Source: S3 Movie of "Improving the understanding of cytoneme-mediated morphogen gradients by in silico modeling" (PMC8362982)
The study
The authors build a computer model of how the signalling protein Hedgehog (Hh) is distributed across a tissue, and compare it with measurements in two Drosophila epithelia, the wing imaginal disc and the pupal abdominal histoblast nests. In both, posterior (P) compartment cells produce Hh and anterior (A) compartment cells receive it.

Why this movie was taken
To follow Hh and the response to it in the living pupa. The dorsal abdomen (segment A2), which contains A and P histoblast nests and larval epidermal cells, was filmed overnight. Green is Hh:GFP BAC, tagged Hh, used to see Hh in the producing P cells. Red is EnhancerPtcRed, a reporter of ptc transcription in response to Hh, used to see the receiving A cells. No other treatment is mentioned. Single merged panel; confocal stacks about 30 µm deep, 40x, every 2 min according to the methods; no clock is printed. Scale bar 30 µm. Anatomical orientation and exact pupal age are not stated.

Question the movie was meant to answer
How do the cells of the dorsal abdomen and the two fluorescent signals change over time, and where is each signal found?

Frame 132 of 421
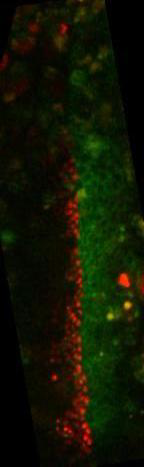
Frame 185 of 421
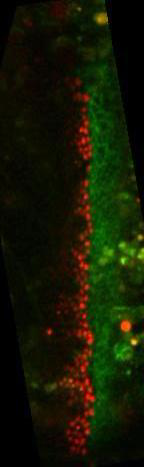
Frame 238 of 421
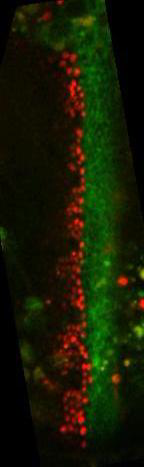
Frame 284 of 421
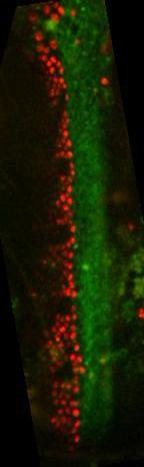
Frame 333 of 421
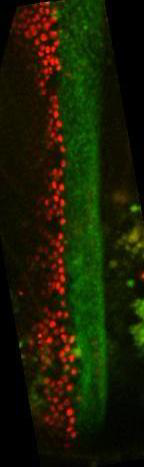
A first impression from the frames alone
Response depth is scalloped: deep clusters of ptc-reporter nuclei alternate with shallow stretches and gaps, and the pattern travels with the tissue for hours. Frames show reporter nuclei several cells deep in some places and one or two deep, with small dark gaps, between them. The scallops can be followed from about frames 193-217 to frame 421 while the sheet moves, and hints are present from about frame 121. The spacing looks roughly repeated, some tens of micrometres, although I did not measure it. The adjacent Hh:GFP mesh shows no matching bright and dim patches. Established knowledge predicts a graded response set by distance from the source, so a smooth source should give a smooth band. Inference: receiving cells may differ stably in competence (lineage patches, cell-cycle history, local cytoneme density), or the sheet may undulate in depth. Persistence during movement argues against a fixed optical shadow.

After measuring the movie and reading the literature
Evenly spaced gaps in fly abdomen's Hedgehog response
In one fly pupa, the strip of abdominal cells that switches on a Hedgehog-response reporter gradually becomes broken by four to five narrow dark gaps about 50 micrometres apart that stay with the tissue for hours, perhaps because evenly spaced bristle-forming cells lie there, although no bristle marker was imaged.

What the claim of a cause needs was not available: no bristle marker, no general nuclear marker, no z-sections of this movie, and one nest in one pupa. So the pattern is shown and its origin is inferred.

As the abdominal histoblast sheet spreads, posterior cells carry Hh:GFP and the anterior cells beside them switch on a nuclear ptc reporter. The first reader saw that this band is scalloped. It is. After straightening the A/P border in every frame, dark stripes cross the band and travel with the tissue. They are not a fixed shadow.

Near the border the gaps are evenly spaced. An automatic rule finds the same four in 7 of 7 sampled frames from 242 to 416, and a fifth in 3 of 7. Late intervals are about 45-54 µm. Three of five hold almost no reporter nuclei. The scallops are not simply old: the three strong gaps have no width at frames 151 and 201 and reach 8-10 µm at the end. Periodicity is firm only from frame 342 (p at most 0.004, or 0.02 without the top gap), borderline at 302 and absent at 202-282. The broader difference in response depth further from the border is not periodic, and the deep cluster at the top is tissue that enters late.

P-side Hh:GFP is not dimmer at the three strong gaps. This argues against tilt or an overlying obstacle and gives no support to a patchy source, although total GFP is not delivered ligand.

My preferred answer, about even odds, is the bristle pattern. Fabre et al. describe sensory organ precursors chosen among A cells during migration, cite earlier cells that may be the posterior macrochaete row, and see evenly dispersed clusters by 36 h. The paper's S1 stack, without the reporter, shows three groups of large basal cells about 30 µm apart just anterior to the border, though automatic minima there were irregular. Such groups could leave holes by lacking the reporter or by displacing neighbours; I cannot tell which. Against this, the cuticle next to P is bristle-free, and the S1 spacing is shorter. Clonal competence patches, other spaced cell types and chance remain open.

The source paper does not mention the gaps. Fig 4A shows a similar notch; its profiles run away from the border, and S4 Text is equations. What is left as new beyond Fabre et al. is evenly spaced interruption of the Hh-response band in this nest. Imaging EnhancerPtcRed with a neuralised or pan-nuclear marker would decide.

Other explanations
Lineage or competence patches (first reader), 18%. For: gaps move with tissue; the broad segment differences are not periodic and could be clonal. Against: clones predict irregular patches, not evenly spaced gaps of 8-10 µm.
Other spaced non-reporter cells (tendon/muscle attachment cells, lodged haemocytes, remaining larval cells), 15%. For: would displace nuclei. Against: larval cells and debris here are bright and transient; gaps stay dark for hours.
Chance pattern in a sparse band, widened by growth, 8%. For: one specimen; untracked periodicity not significant at 202-282; deep band aperiodic. Against: p 0.004 or less at frames 342-416 (0.02 or less without the top gap) with four shuffle block sizes.
Sheet undulation or z-truncation, 6%. For: no z data for this movie. Against: stack about 30 µm deep; P cells opposite not dimmed; narrow gaps.
Local deficit in Hh or cytoneme supply, 3%. For: it would leave cells unresponsive without moving them, which is untested. Against: no matching green variation, although total Hh:GFP is not delivered Hh.
Fixed optical shadow, compression or scaling, under 1%: gaps travel with the tissue.

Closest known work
PMC2409322 (Fabre 2008), nearest, opened by passages: abdominal SOPs arise in A histoblasts during migration and become evenly dispersed clusters; cites Shirras & Couso 1996 for possible posterior-row precursors at about 20 h APF. Same: tissue, stage, even spacing. Left as new: evenly spaced interruptions of the Hh-response band, and their opening over time; the link to bristles is mine.
PMC5565369, PMC8410076 (same laboratory; opened by passages): same tissue; passages returned mention no gaps.
PMC10264100 (opened by passages): pupal abdomen Frizzled gradient; not this.
PMC6677740, PMC10511103 (abstracts only): Notch-based bristle spacing on the thorax.
No search returned regular ptc gaps in the abdomen. Bischoff 2013 and Shirras & Couso 1996 were not read.

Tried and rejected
Fixed shadow: rejected, gaps move with tissue. Matching Hh:GFP dimming: none at 3 of 5 gaps and none at the fifth (66 vs 57); at gap 77 green is dimmer (33 vs 47), where the traced border is unreliable because a second tissue front joins. Periodicity of the deeper band: not significant. Periodicity before about frame 300 in untracked profiles: not supported; the earlier significance in tracked profiles is withdrawn as evidence of early order. Stable pattern from frame 121: not supported as such, since the three strong gaps have zero width at frames 151 and 201. Automatic minima in S1: irregular; dark-blob detection gave 7-9 µm bodies at y about 430-440 and 770, the third group by eye and y-z reslice. S2: saturated.

